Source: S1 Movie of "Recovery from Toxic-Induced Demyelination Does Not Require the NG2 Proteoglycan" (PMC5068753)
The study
The authors ask what the NG2 proteoglycan does in oligodendrocyte precursor cells (OPCs). They compare mice lacking NG2 (NG2-/-, eYFP knocked into the NG2 locus) with wild-type littermates (NG2+/+), using isolated OPCs in culture and a cuprizone model of myelin loss and repair.

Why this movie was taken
It is the wild-type (NG2+/+) example of the chemokinesis assay, which measures undirected migration; a companion movie shows NG2-/- cells. OPCs were isolated by immunopanning from the brains of postnatal day 6-9 mice and plated in culture medium with either PDGF-AA (30 ng/ml) or FGF2 (20 ng/ml); which one was used here is not stated. Single greyscale panel from a JuLI Br live cell analyzer; no fluorescent marker is described for this assay. Images were taken every 15 min for 18 h; the file has more frames than this implies, so time per frame is uncertain. No clock or scale bar is visible in the frames supplied. Cells were tracked with MTrackJ in ImageJ.

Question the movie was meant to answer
How do individual wild-type OPCs behave and move over 18 h, how far and how fast?

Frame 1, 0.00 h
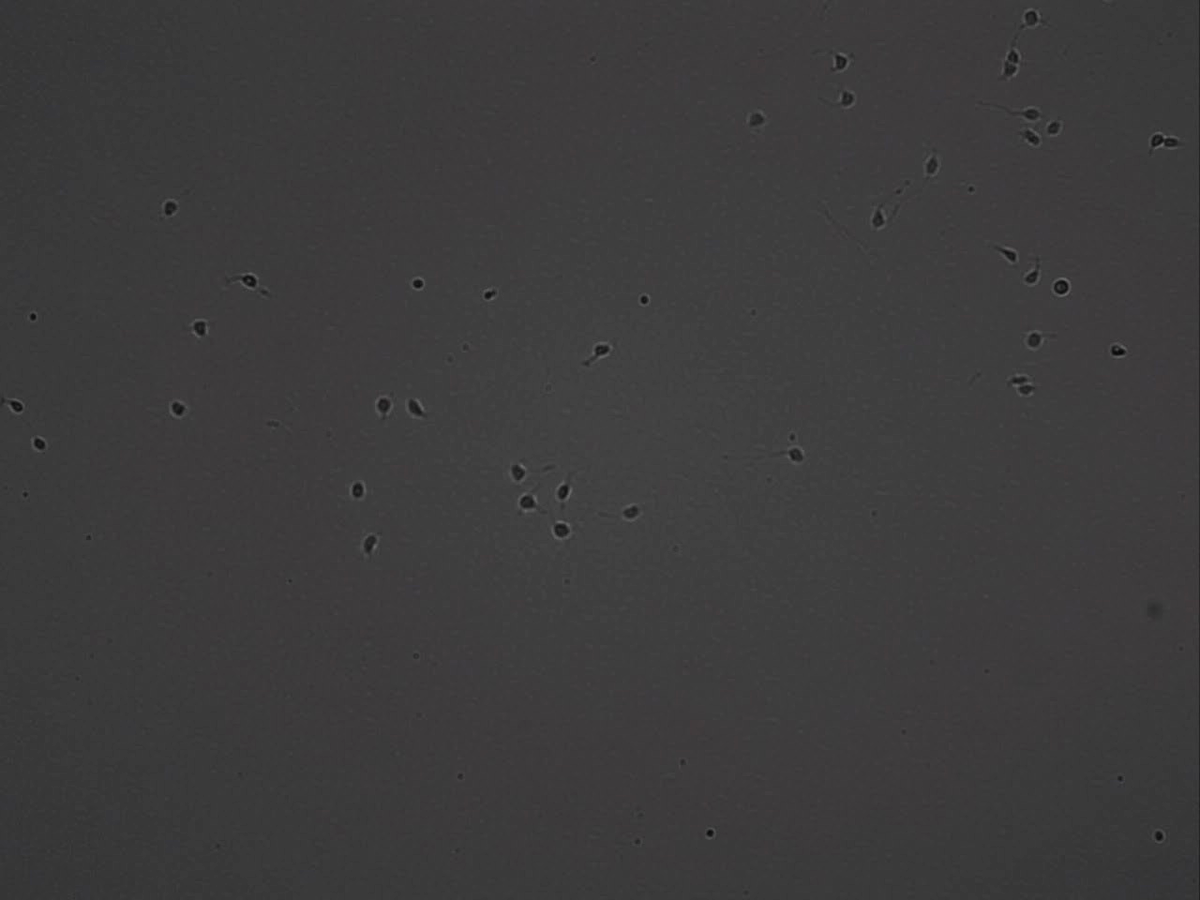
These wild-type oligodendrocyte precursors are spread thinly across the dish, most already attached and many polarised. Several small cell bodies carry one long, thin process, others have two at opposite ends, and none has the branched arbor of a differentiating oligodendrocyte. In other work, this simple unipolar or bipolar form is typical of migrating OPCs: a leading process explores the substrate through actin-driven growth at its tip, and the soma follows by actomyosin contraction and microtubule-guided nuclear movement. A still frame cannot say which process is leading and which is trailing.

PDGF-AA, acting through PDGFRα, or FGF2, acting through FGF receptors, is known to keep OPCs proliferative and motile. Because the factor is presumably uniform in the medium, the assay asks how far and fast cells move without a directional cue. NG2, a transmembrane proteoglycan, is linked in other work to polarity through Rho GTPase signalling; this movie supplies the baseline with NG2 present.

Rounded cells without visible processes may be still spreading, preparing to divide or unhealthy, while the smallest dark bodies are probably dead cells or fragments. A few touching pairs could be recent daughters or chance neighbours. The wide gaps elsewhere leave most cells free to roam with little contact.

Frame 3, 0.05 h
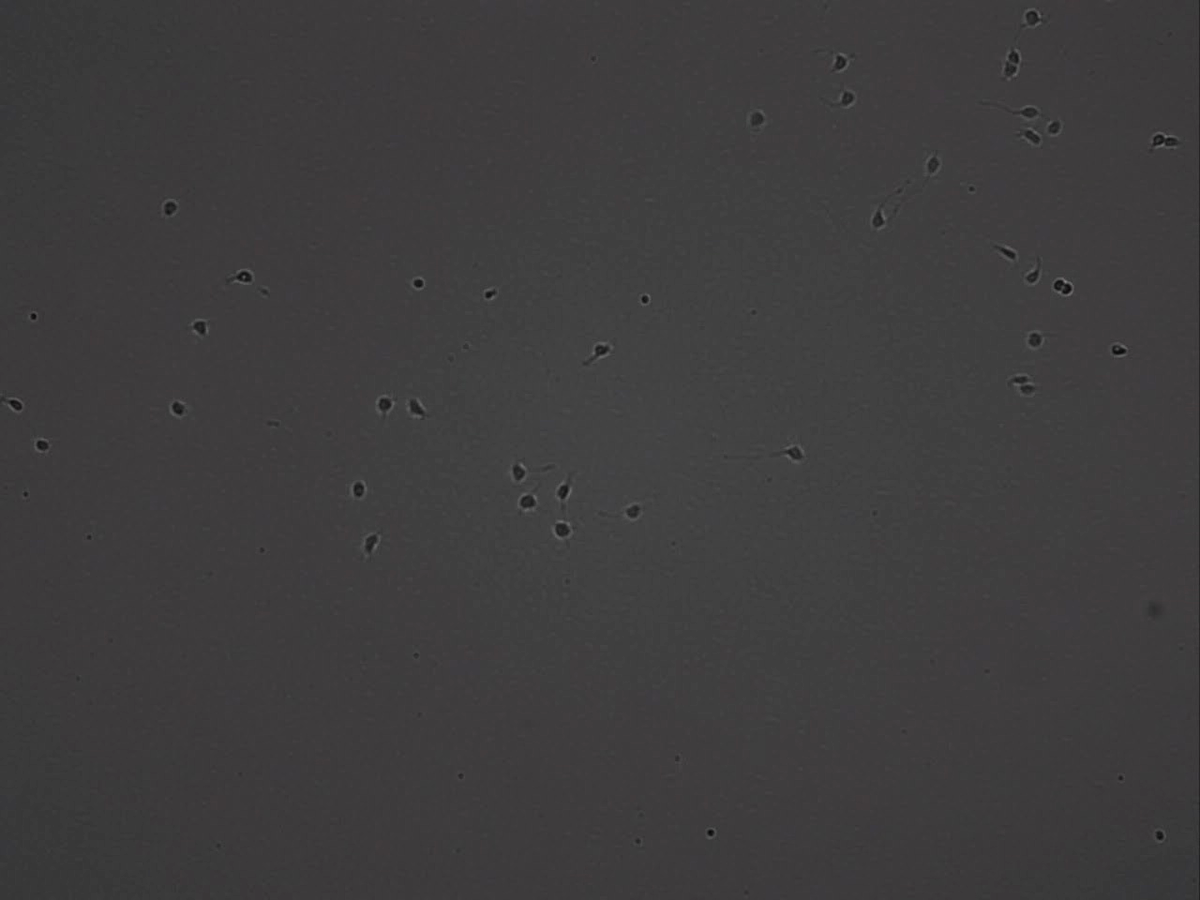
One precursor has divided. A smooth, round cell without processes, close to two polarised cells, is now two smaller rounded bodies of similar size pressed together. Of the explanations offered earlier for rounded cells, mitosis best fits this one, although the chromosomes are not visible. In animal cells generally, cortical actomyosin tension rounds the cell for mitosis, then RhoA activates an actomyosin ring that pinches it in two. Here the furrow formed between one frame and the next, as expected for a process lasting minutes. The daughters may still share a midbody bridge, and neither has visibly grown a process. Division fits OPCs kept cycling by PDGF-AA or FGF2, and it adds two new tracks to the assay.

Most other cells barely moved. One bipolar cell's soma shifted slightly away from a small swelling on its far side, perhaps the start of a step, but too little to call migration yet.

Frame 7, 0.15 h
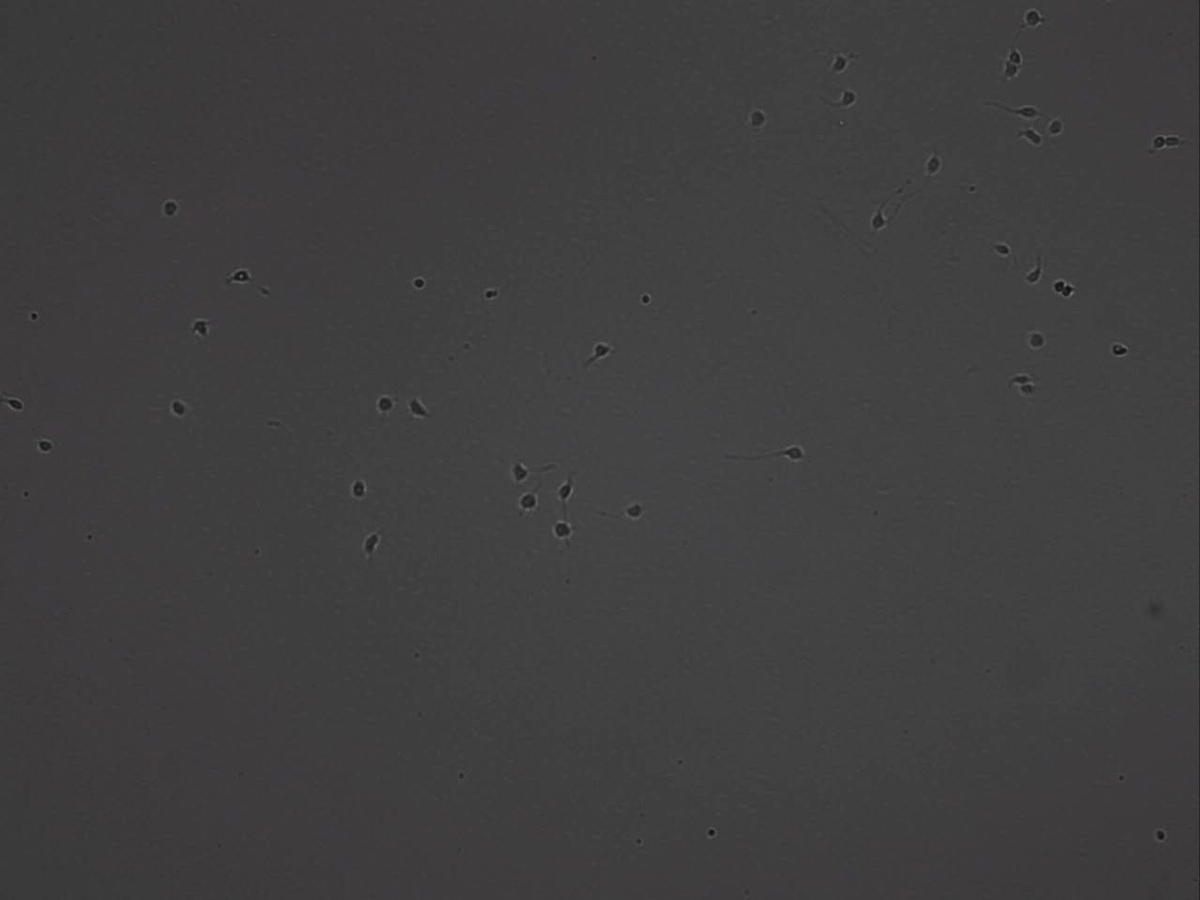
A few precursors take short steps while most stay in place. The clearest is a tapered cell near the newly divided pair: its soma has moved roughly half a cell width toward its process and become more compact, leaving a faint thread behind. This fits the process leading and actomyosin contraction probably drawing the cell body up behind it, though retraction alone could also shorten the cell. The bipolar cell noted earlier has moved a little further in the same direction, while the swelling beyond it stayed put. That supports a real step, with the swelling perhaps marking its trailing process.

The two daughters remain together, but their outlines are less smooth, perhaps because cortical tension is relaxing and they are starting to respread; blebbing is also possible.

Long processes elsewhere hardly changed length, so exploration and soma movement are not synchronised between cells. With frame timing uncertain, these steps give no reliable speed.

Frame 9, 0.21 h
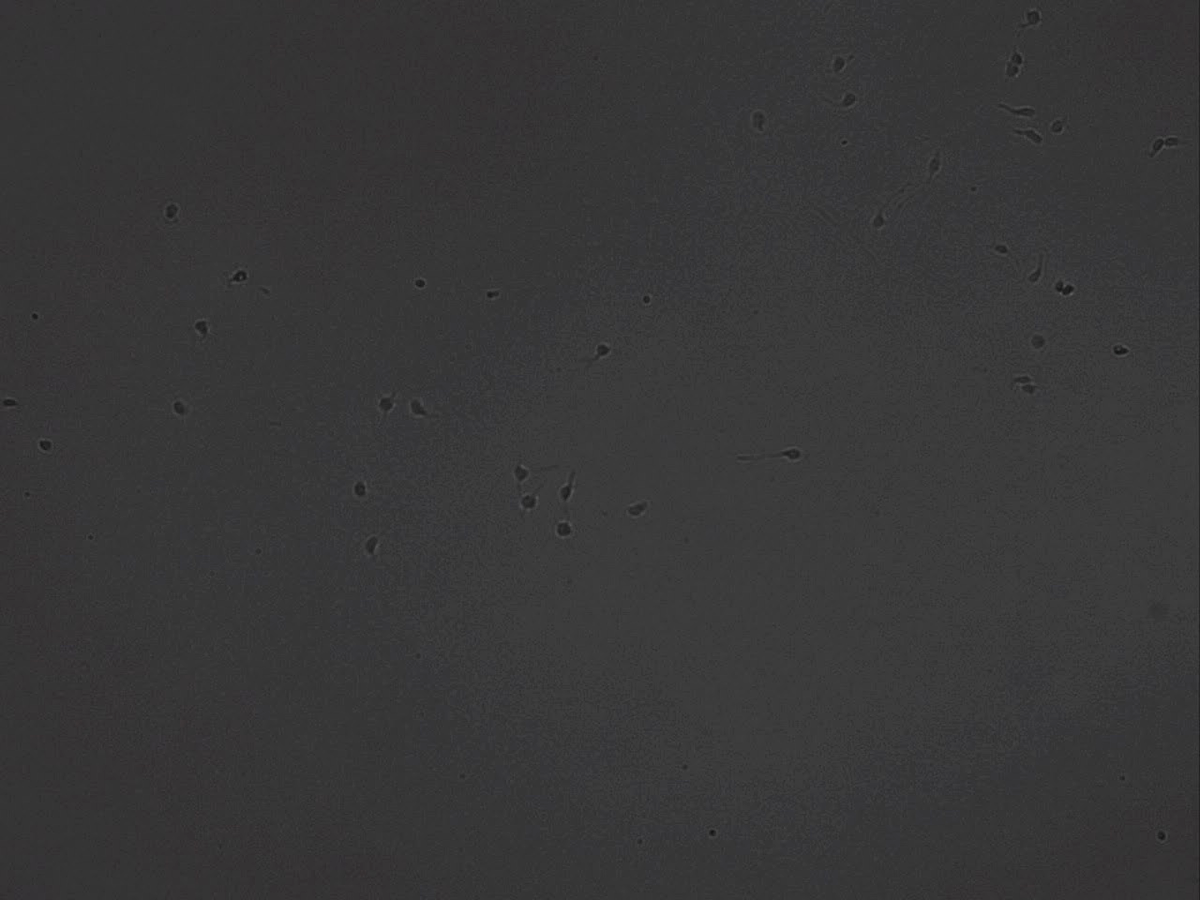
Precursors are remodelling their processes more than moving their somata. The isolated unipolar cell has pulled in the far end of its long process by roughly a soma width, and that end now looks thicker, while its soma barely advanced. Most of this shortening is therefore at the tip, probably as actin and microtubules are lost or drawn back where adhesion fails; the swelling could be a retraction bulb or a spread growth cone. A tapered cell near the newly divided pair also has a shorter process. Another cell's faint process is no longer visible and its soma has become oblique, but this frame is dimmer, so complete retraction is uncertain.

Other cells are gaining polarity: some rounded ones become angular or elongated, and one puts out short projections. Failed exploration and new protrusion together are expected without a directional cue, when local Rac and Rho activity probably sets each cell's axis. The daughters remain together.

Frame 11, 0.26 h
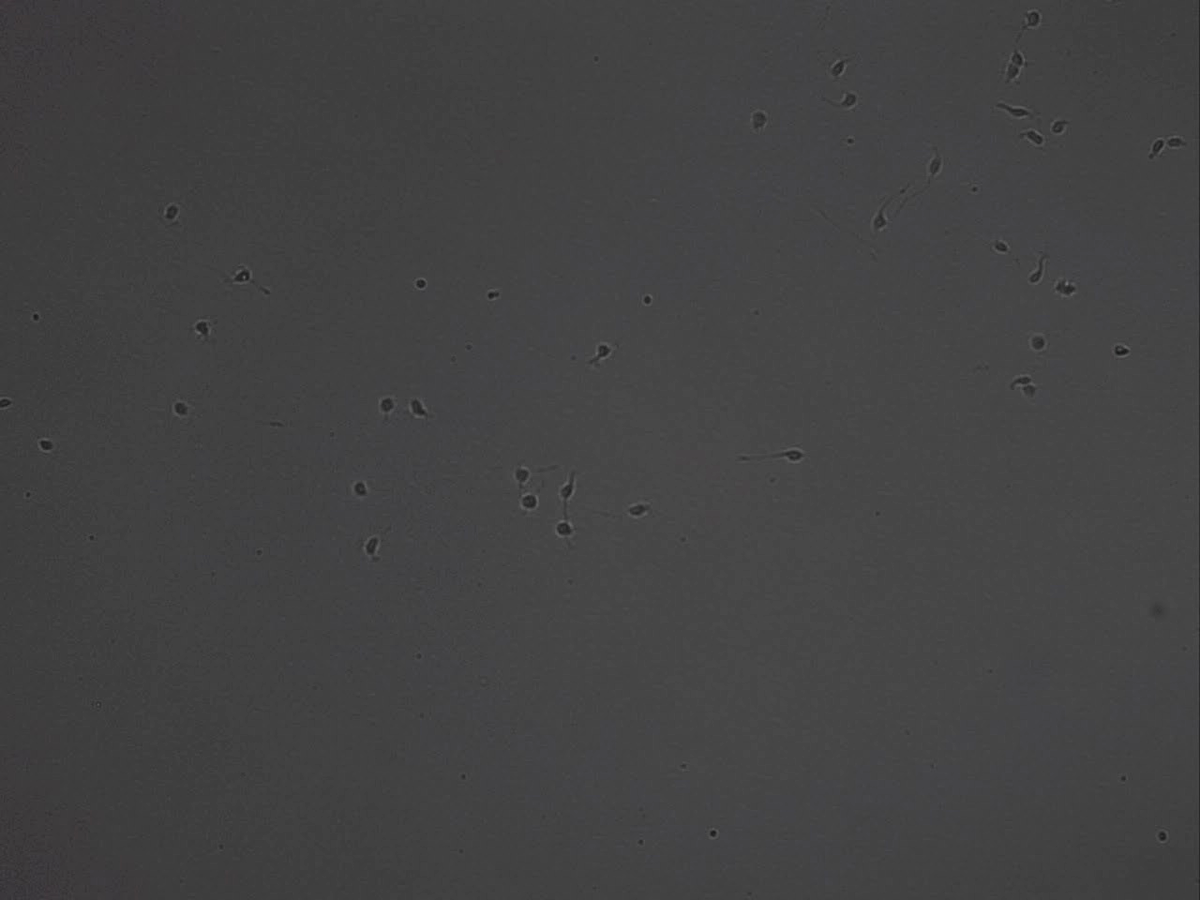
The newborn daughters are probably starting to respread: their smooth, rounded outlines have become ragged with short projections while they stay together. This favours new adhesion and actin protrusion as mitotic cortical tension falls, though blebbing remains possible.

The cell near the edge of the group that became oblique last time now shows fine processes from both ends. Its earlier process was probably hidden by the dimmer, softer image, so I withdraw the suggestion of complete retraction; some new growth is still possible. A thin thread now joins the earlier bipolar cell to its distant swelling, confirming that the swelling belongs to that cell's process. Its soma has shifted slightly back toward it, so calling that process trailing was premature.

Elsewhere, one cell has lost a short projection and rounded up, probably because its nascent adhesions failed. Most somata barely moved, so these precursors are still testing their surroundings more than travelling.

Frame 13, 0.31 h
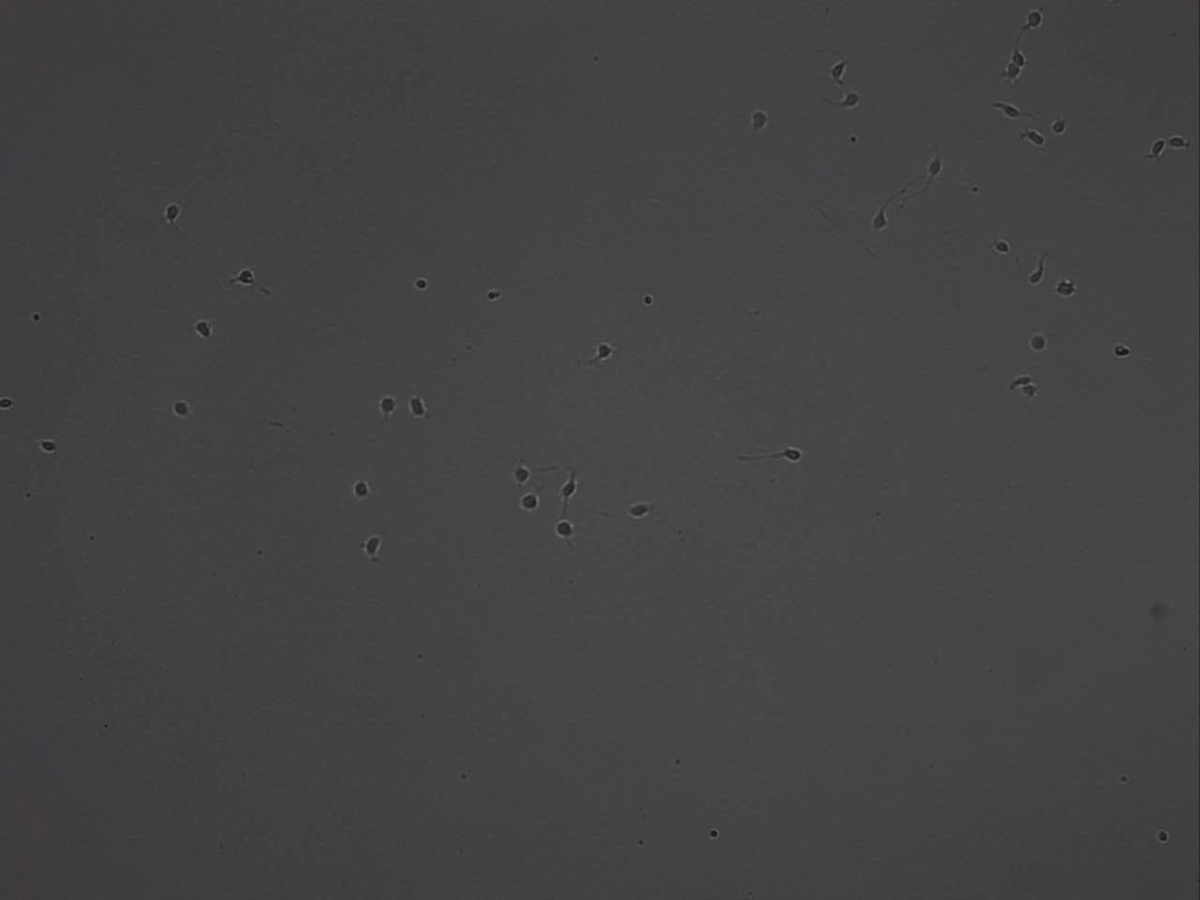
The precursors are still reshaping more than travelling. Several isolated cells show firmer polarity: one rounded cell has tapered into a soma with a short basal process, and another has become blocky with projecting corners. This is probably local actin protrusion competing with cortical contraction before one axis wins. The cell with two diverging processes keeps both, so it has not yet committed. An elongated cell in the crowded group has shifted its soma slightly toward one end, one of the few hints of displacement.

The oblique cell beside the central cluster keeps its long, fine process, although it is near the limit of contrast here. The newborn daughters remain close together with short projections and no long process.

The bipolar cell's soma has edged back toward its distant swelling, which has stayed in place, and a faint thread still links them. The swelling therefore belongs to that cell's process, probably as an adhered tip or varicosity, and the small reversal suggests that either end of a bipolar OPC can take over traction.

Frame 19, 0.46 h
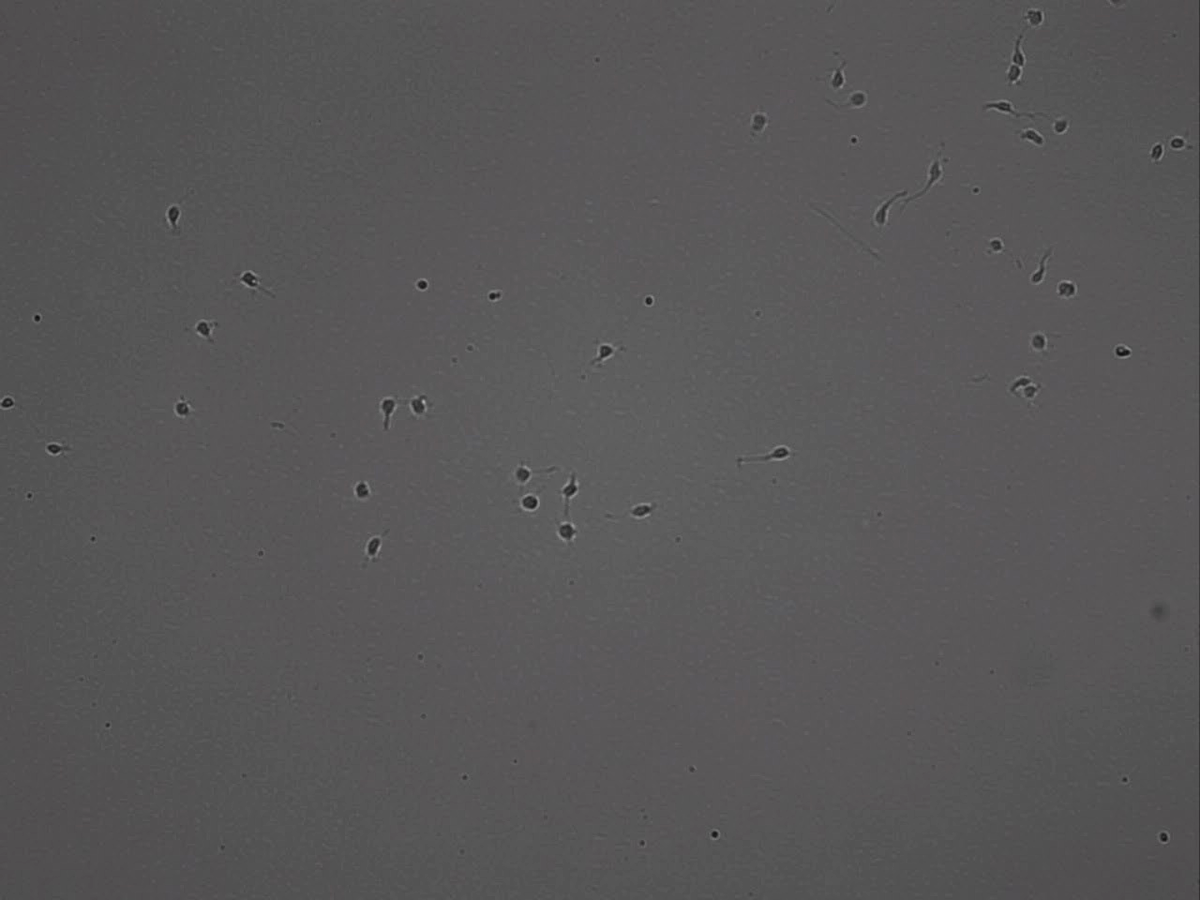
Somata are now travelling, in two different modes. The isolated unipolar cell has moved most of a soma width toward its process tip over two successive steps. The tip stayed in place and now looks slightly splayed, so this time the process shortened from the soma end. That makes it a leading process and favours an adhered growth cone over a retraction bulb; actomyosin contraction is probably hauling the nucleus and cell body toward that anchor.

In the crowded group, an elongated cell has done the reverse: its soma has moved steadily away from its long, thin process, leaving that process stretched behind as a trailing one. Process length alone therefore does not predict direction.

Elsewhere, the cell with a short basal process has lengthened it while its soma hardly moved, suggesting a protrusion phase before any translocation. Many other fine projections appear together as the image brightens, so they cannot be counted as new growth. Most remaining somata moved little, so migration stays intermittent and unsynchronised between cells, with no shared heading, as expected under uniform growth factor.

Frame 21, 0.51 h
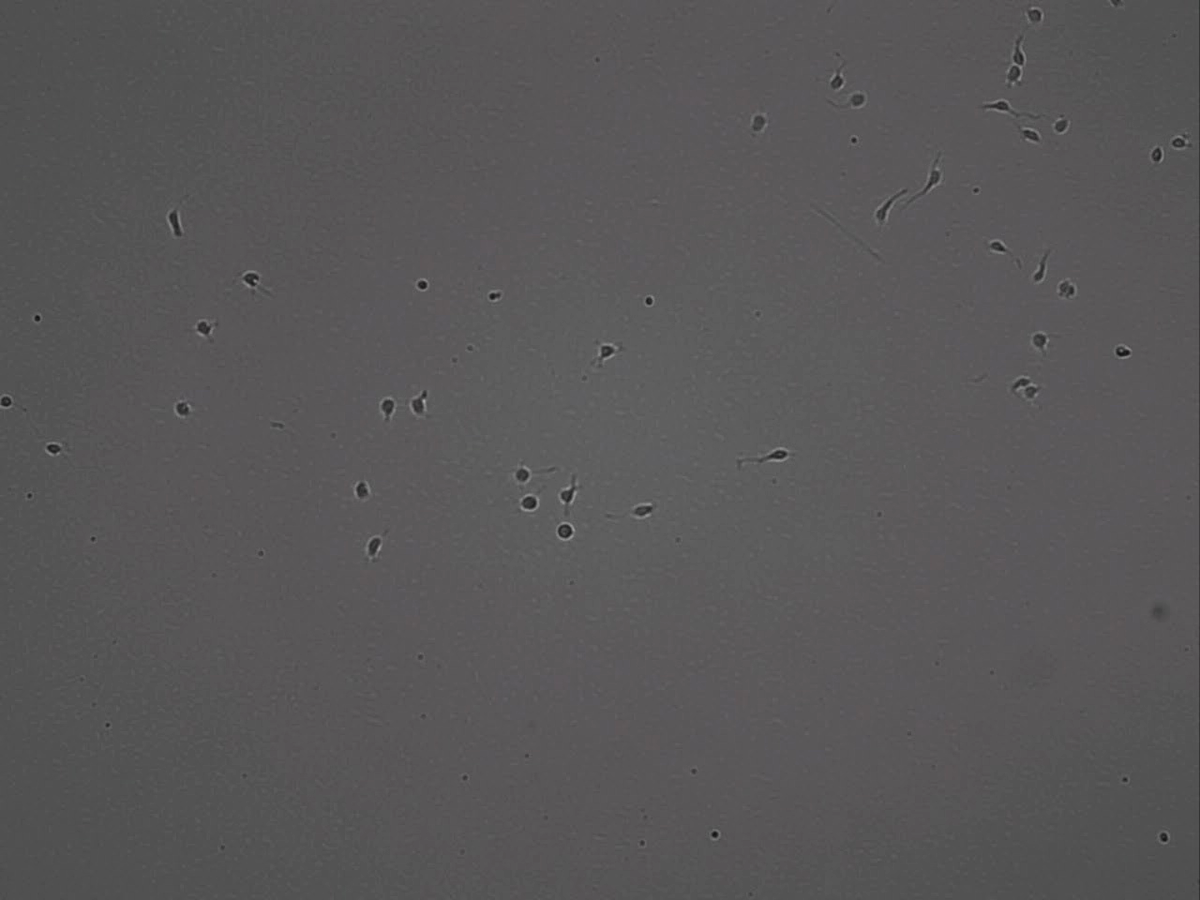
The precursors are choosing and abandoning protrusions faster than they travel. The cell that had lengthened its basal process has now drawn most of it back without moving its soma, so that extension was failed exploration and not, as I suggested, preparation for translocation. Its immediate neighbour has done the opposite, putting out a blunt projection and becoming elongated.

Two other cells show clearer polarity. A rounded cell in the crowded group has become tapered, with a thin process reaching toward a small mark previously separate from it. An isolated tapered cell has become bipolar, with a broad end opposite a fine process. Local actin growth and adhesion probably stabilise these axes.

The isolated unipolar cell keeps its process tip in place while its soma edges slightly toward it, consistent with pulling on an anchor. In the small central cluster, one cell has become smoother and rounder, losing its short projections and the apparent contact with its neighbour's process. This could be mitotic rounding or just loss of adhesion.

